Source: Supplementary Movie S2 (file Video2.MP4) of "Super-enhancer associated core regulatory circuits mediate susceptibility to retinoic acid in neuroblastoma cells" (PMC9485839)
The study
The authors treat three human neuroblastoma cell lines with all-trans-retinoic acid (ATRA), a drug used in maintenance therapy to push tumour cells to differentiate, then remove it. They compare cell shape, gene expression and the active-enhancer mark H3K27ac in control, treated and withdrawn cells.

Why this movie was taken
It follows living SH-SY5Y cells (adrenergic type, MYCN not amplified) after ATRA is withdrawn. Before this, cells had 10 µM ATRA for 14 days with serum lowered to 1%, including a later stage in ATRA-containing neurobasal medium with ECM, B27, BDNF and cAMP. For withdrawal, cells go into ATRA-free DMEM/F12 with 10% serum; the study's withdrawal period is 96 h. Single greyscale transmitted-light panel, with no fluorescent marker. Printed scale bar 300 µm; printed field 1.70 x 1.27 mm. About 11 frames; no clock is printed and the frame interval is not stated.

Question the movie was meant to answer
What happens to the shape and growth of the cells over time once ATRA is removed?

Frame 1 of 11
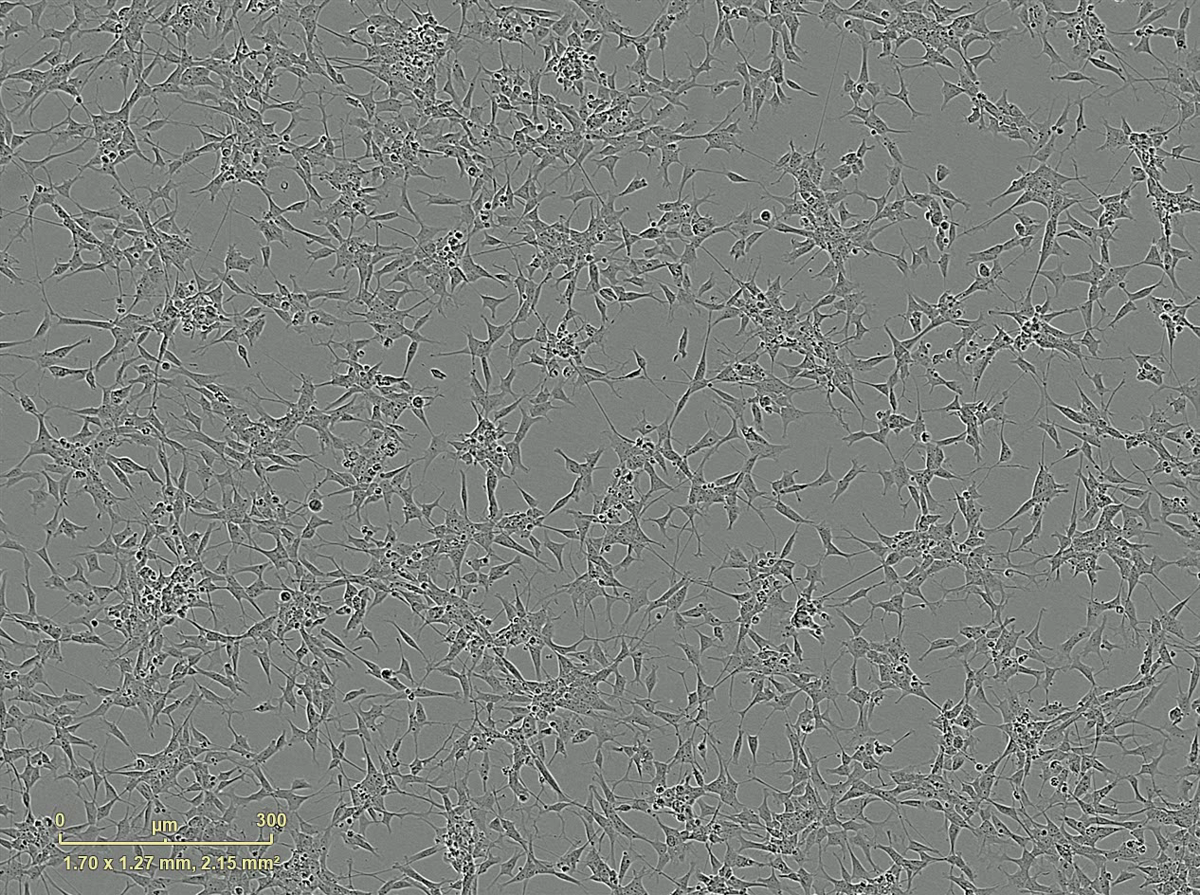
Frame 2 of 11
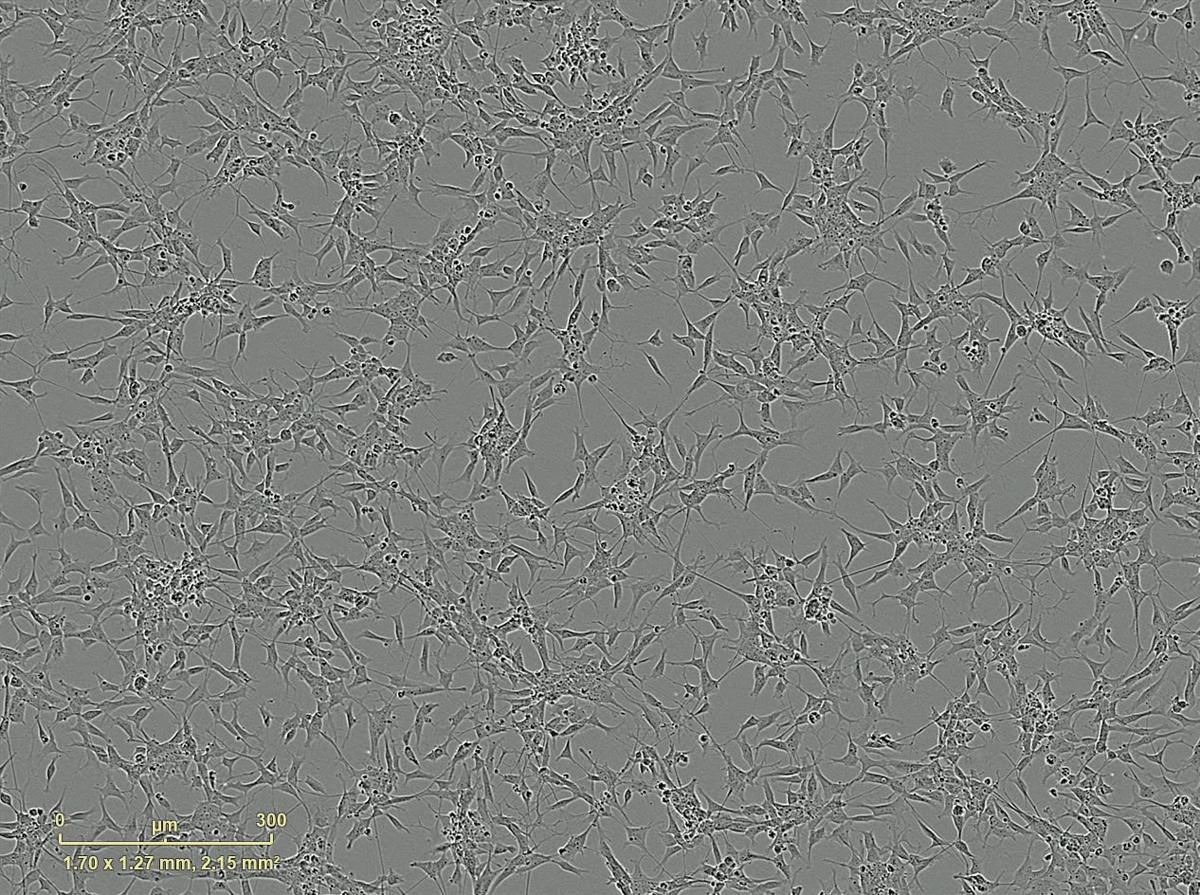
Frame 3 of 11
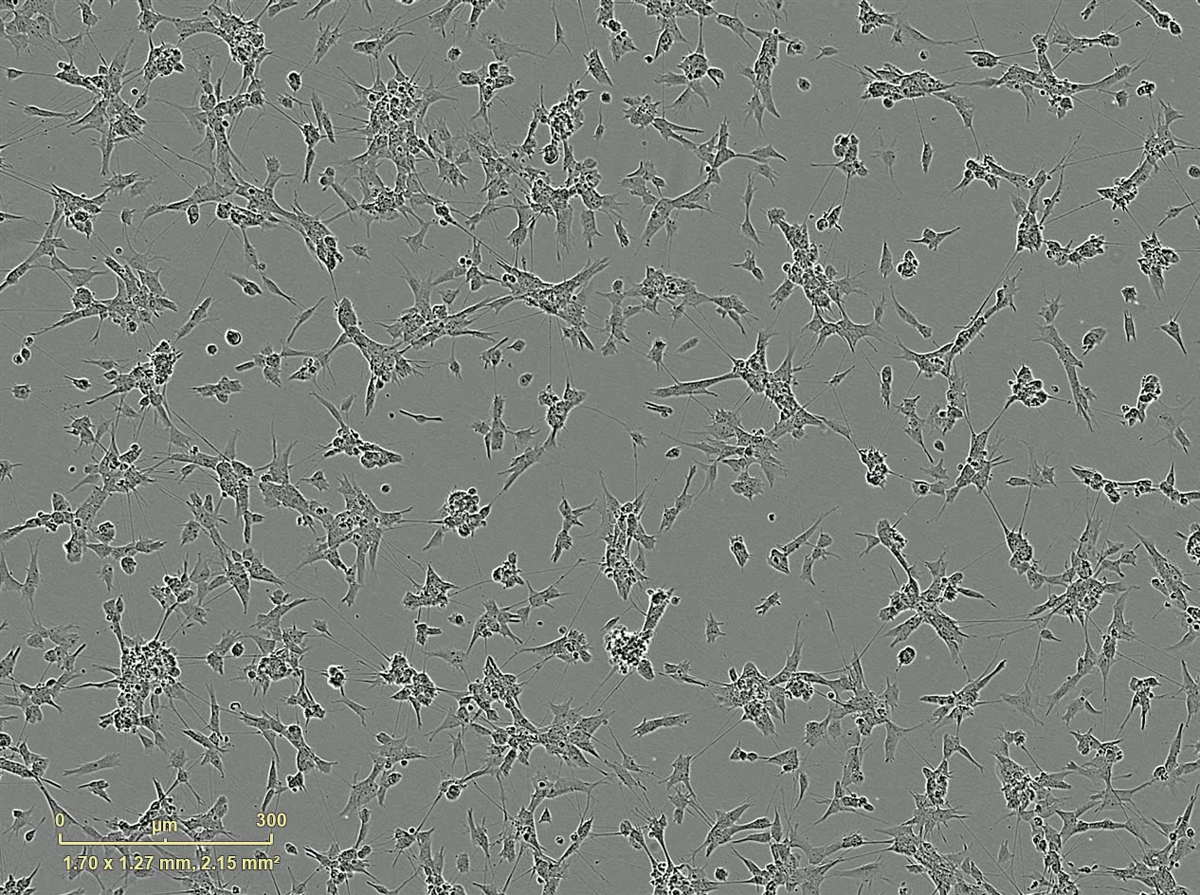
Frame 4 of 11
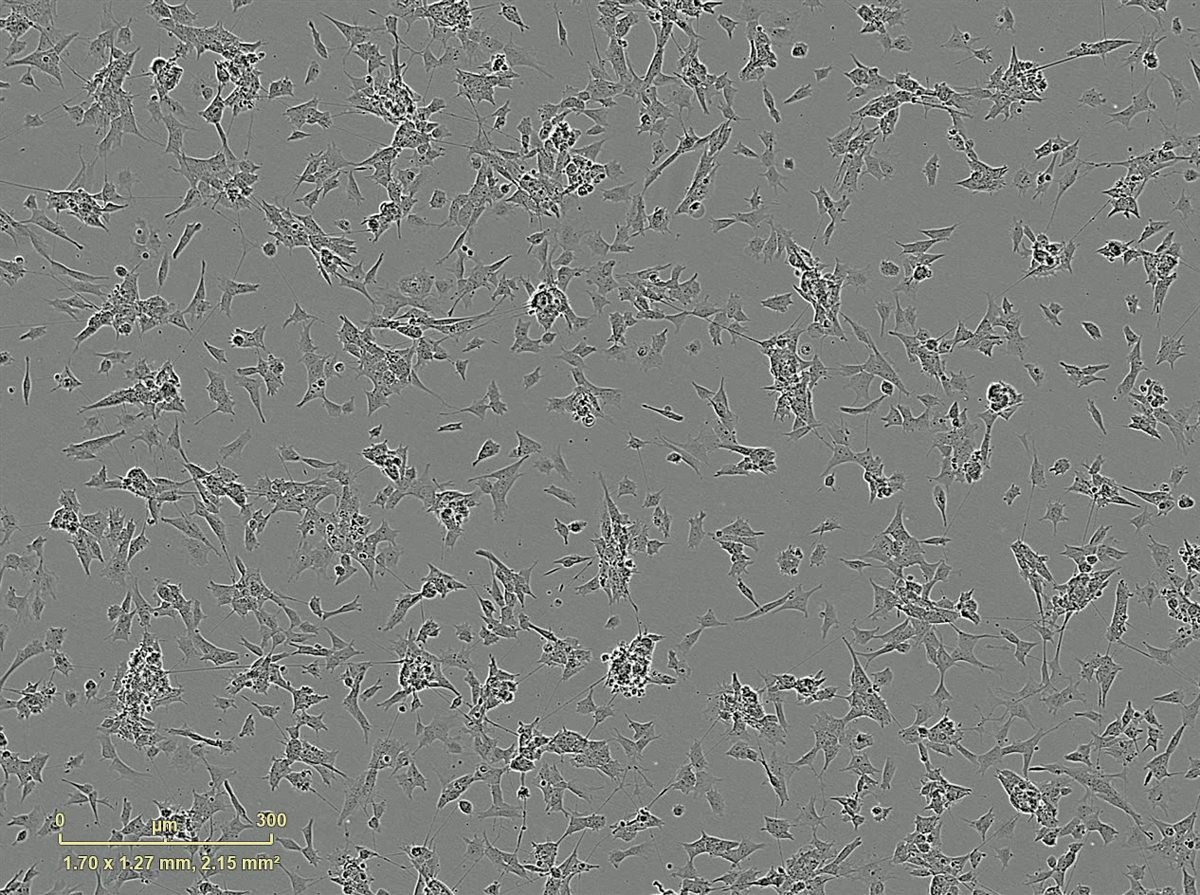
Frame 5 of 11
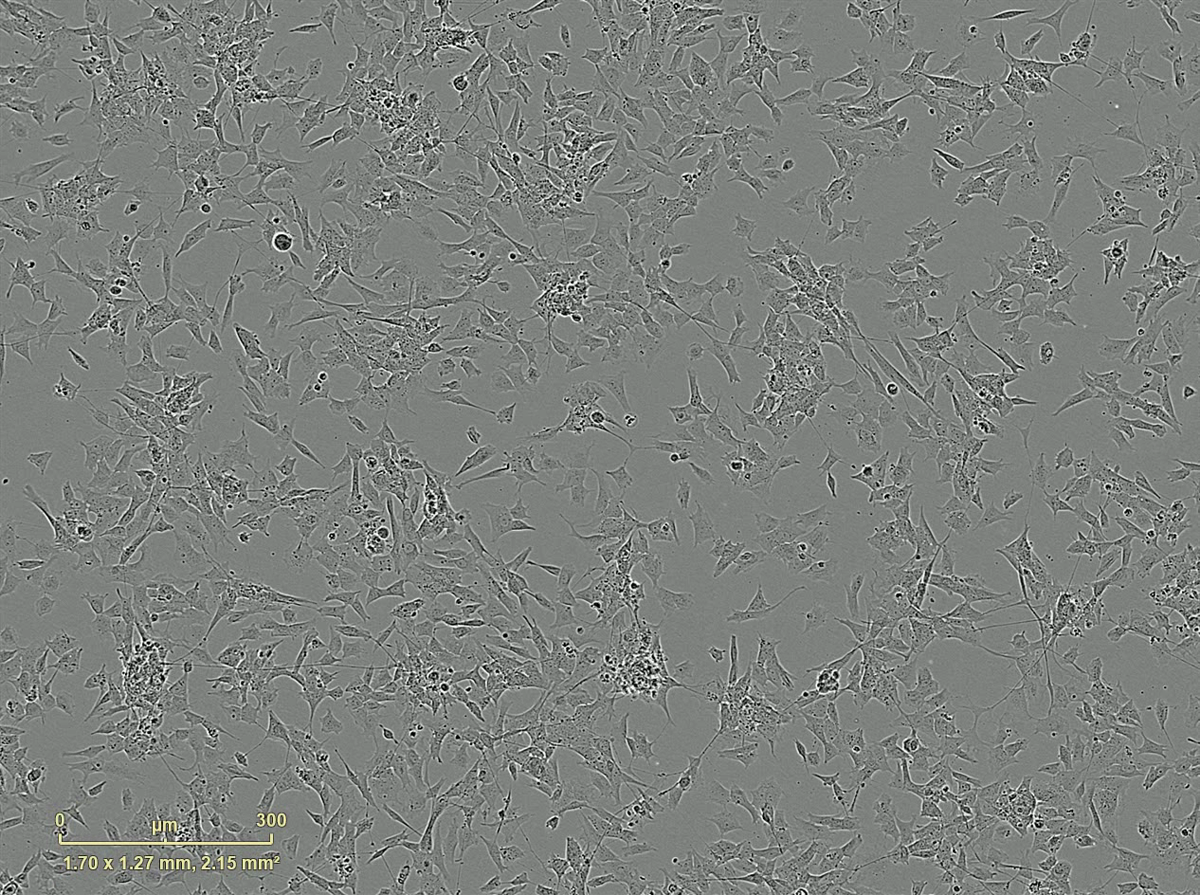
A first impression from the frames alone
The culture contracts into clumps before it spreads, and recovery starts after a lag. Seen: tapered, spread cells become compact, spiky-edged clumps by frame 3. By the notes' measurements, clear ground rises from about 16% to 38%, is still about 36% in frame 4, then falls to about 23% in frame 5. Established knowledge: serum lipids acting through RhoA can contract neuronal cells quickly, and such responses often relax. Inference: a state still largely present one frame later may need more than a brief contractile pulse, for example lost adhesion, matrix change, partial detachment or slow rebuilding of adhesions after the supplements are removed. The frame interval is unknown, so the lag cannot be converted to hours, and the field also shifted, so handling remains a rival cause.

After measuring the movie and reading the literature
Cells shrink into clumps, then spread out flat
In one culture of drug-treated nerve-like tumour cells, the whole field pulls into clumps within a single frame and begins to flatten by the next frame, although the cleared ground takes about one frame longer to refill; the cause was not tested.

The tests that would name a cause are missing: there is no mock change, no serum-only or ATRA-retained arm, no inhibitor, no clock and no second SH-SY5Y movie. The abrupt contraction was seen once and did not repeat in the BE2C movie (0 of 1).

That one event is real. In frames 1 and 2 the field holds a loose net of tapered, branched cells with 17% clear ground. In frame 3 they are bunched into bright-edged clumps joined by thin strands, with 37% clear ground; frames 4 to 6 give 35, 24 and 16%. The field moved at that step, but frames 2 and 3 register to one offset, so this is the same patch. In the shared area 77 of 77 tiles lost cover, against 38 of 77 in the preceding pair.

The claimed lag is half right. Cleared ground hardly changes from frame 3 to 4 (32 of 77 tiles still rising; interval -0.038 to +0.001). The halo of tall, rounded cells behaves differently: it rises in 68 of 77 tiles, then in only 10 of 77 at the next step, and this holds at four thresholds. It is not fully back to baseline in frame 4 at three of them. Cells therefore begin to relax by the next frame, while the ground refills later, plausibly because clumps must disperse. Lost adhesion or matrix change is not needed to explain this, but is untested.

The likeliest cause, at about 60%, is the medium switch: the Methods move cells from ATRA, B27, BDNF and cAMP in neurobasal medium to 10% serum. That it lies between frames 2 and 3 is inferred from the field jump. Related cells retract acutely through RhoA/ROCK: human NT2 neurons given LPA retract about 65 µm in 45 minutes, with normal neurite length at 24 hours.

Evidence against: BE2C cells clear ground gradually, before any large jump, and their halo falls where that of SH-SY5Y rises. Handling remains a rival; four of four later large jumps caused no contraction, but three are in BE2C and the fourth is in a nearly confluent field. Cell loss is open, since clumped cells could not be counted.

The paper reports retracted projections and end states; Fig. 2, Supplementary Fig. S2 and the passages read show no early time point. This is an undescribed instance of a familiar response, and a caution that early change after 'withdrawal' may not reflect retinoid loss.

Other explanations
(1) Mechanical, temperature, drying or washing shock during handling; about 20%. For: the field jumps about 69 px at the same step. Against: 4 of 4 later large jumps (S2 8-9; S1 11-12, 17-18, 23-24) gave no rise in clear ground. Weak control: what was done at those steps is unknown, S2 was near confluence by then, and three of the four are another line. S1 6-7 did show a rise (0.490 to 0.550), though with falling halo.
(2) Selective detachment or loss of cells as the main cause; about 12%, possible contributor. For: fewer distinguishable cells, no count. Against: clumps denser, halos double, strands remain, ground refills in two to three frames.
(3) Slow loss of ATRA signalling through transcription; about 6%. Against: onset within one interval, no precursor from frame 1 to 2. The interval length is unknown.
(4) Different well, replating, splice, focus or display artefact; about 2%. Against: one registration offset, constant frame means (126.6-126.8), visible shape change.

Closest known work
Nearest opened: PMC4340918 (passages): retinoic-acid-differentiated human NT2 neurons; LPA causes growth-cone collapse and about 65 um retraction in 45 min, with no length difference at 24 h. Same: acute retraction that does not last. Differs: one lipid, other cell type, and the two time points come from separate assays.
PMC5641356 (passages opened): S1P retracts DRG and NSC-34 neurites via S1P3/RhoA/ROCK within an hour. Same kind; no serum switch, and no recovery in the passages read.
PMC3164175 (passages opened): LPI and LPA activate RhoA, LPI retracts PC12 neurites.
PMC7021812 (abstract only): 5-HT4R/RhoA rounding and retraction in neuroblastoma cells.
PMC2631511 (passages opened): toxin-driven process retraction in SH-SY5Y over weeks; different cause and pace.
Classic serum/LPA/thrombin rounding papers are from memory only; PMC2120222 and PMC4828168, tried as the Shipley protocol, were unavailable.
Left as new: only the setting, a whole-field clumping and prompt relaxation in one SH-SY5Y withdrawal movie.

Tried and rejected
Splice, different well or replating: rejected by registration. Threshold dependence: four clear-ground thresholds, two filter scales, four halo thresholds. Field-of-view change: overlap-only and common-region measures. Handling alone: no contraction at 4 of 4 later large jumps, an incomplete control. My earlier reading of S1 as a partial repeat: withdrawn, because its halo area falls where S2's rises. A clock: large jumps recur about every 6 frames in both movies, suggesting regular handling, but no record confirms it, so no time is claimed. Isolated-object areas: small, unmatched samples. Cell counts: larger crops were inspected but overlapping cells in clumps could not be counted reliably, so loss stays open.

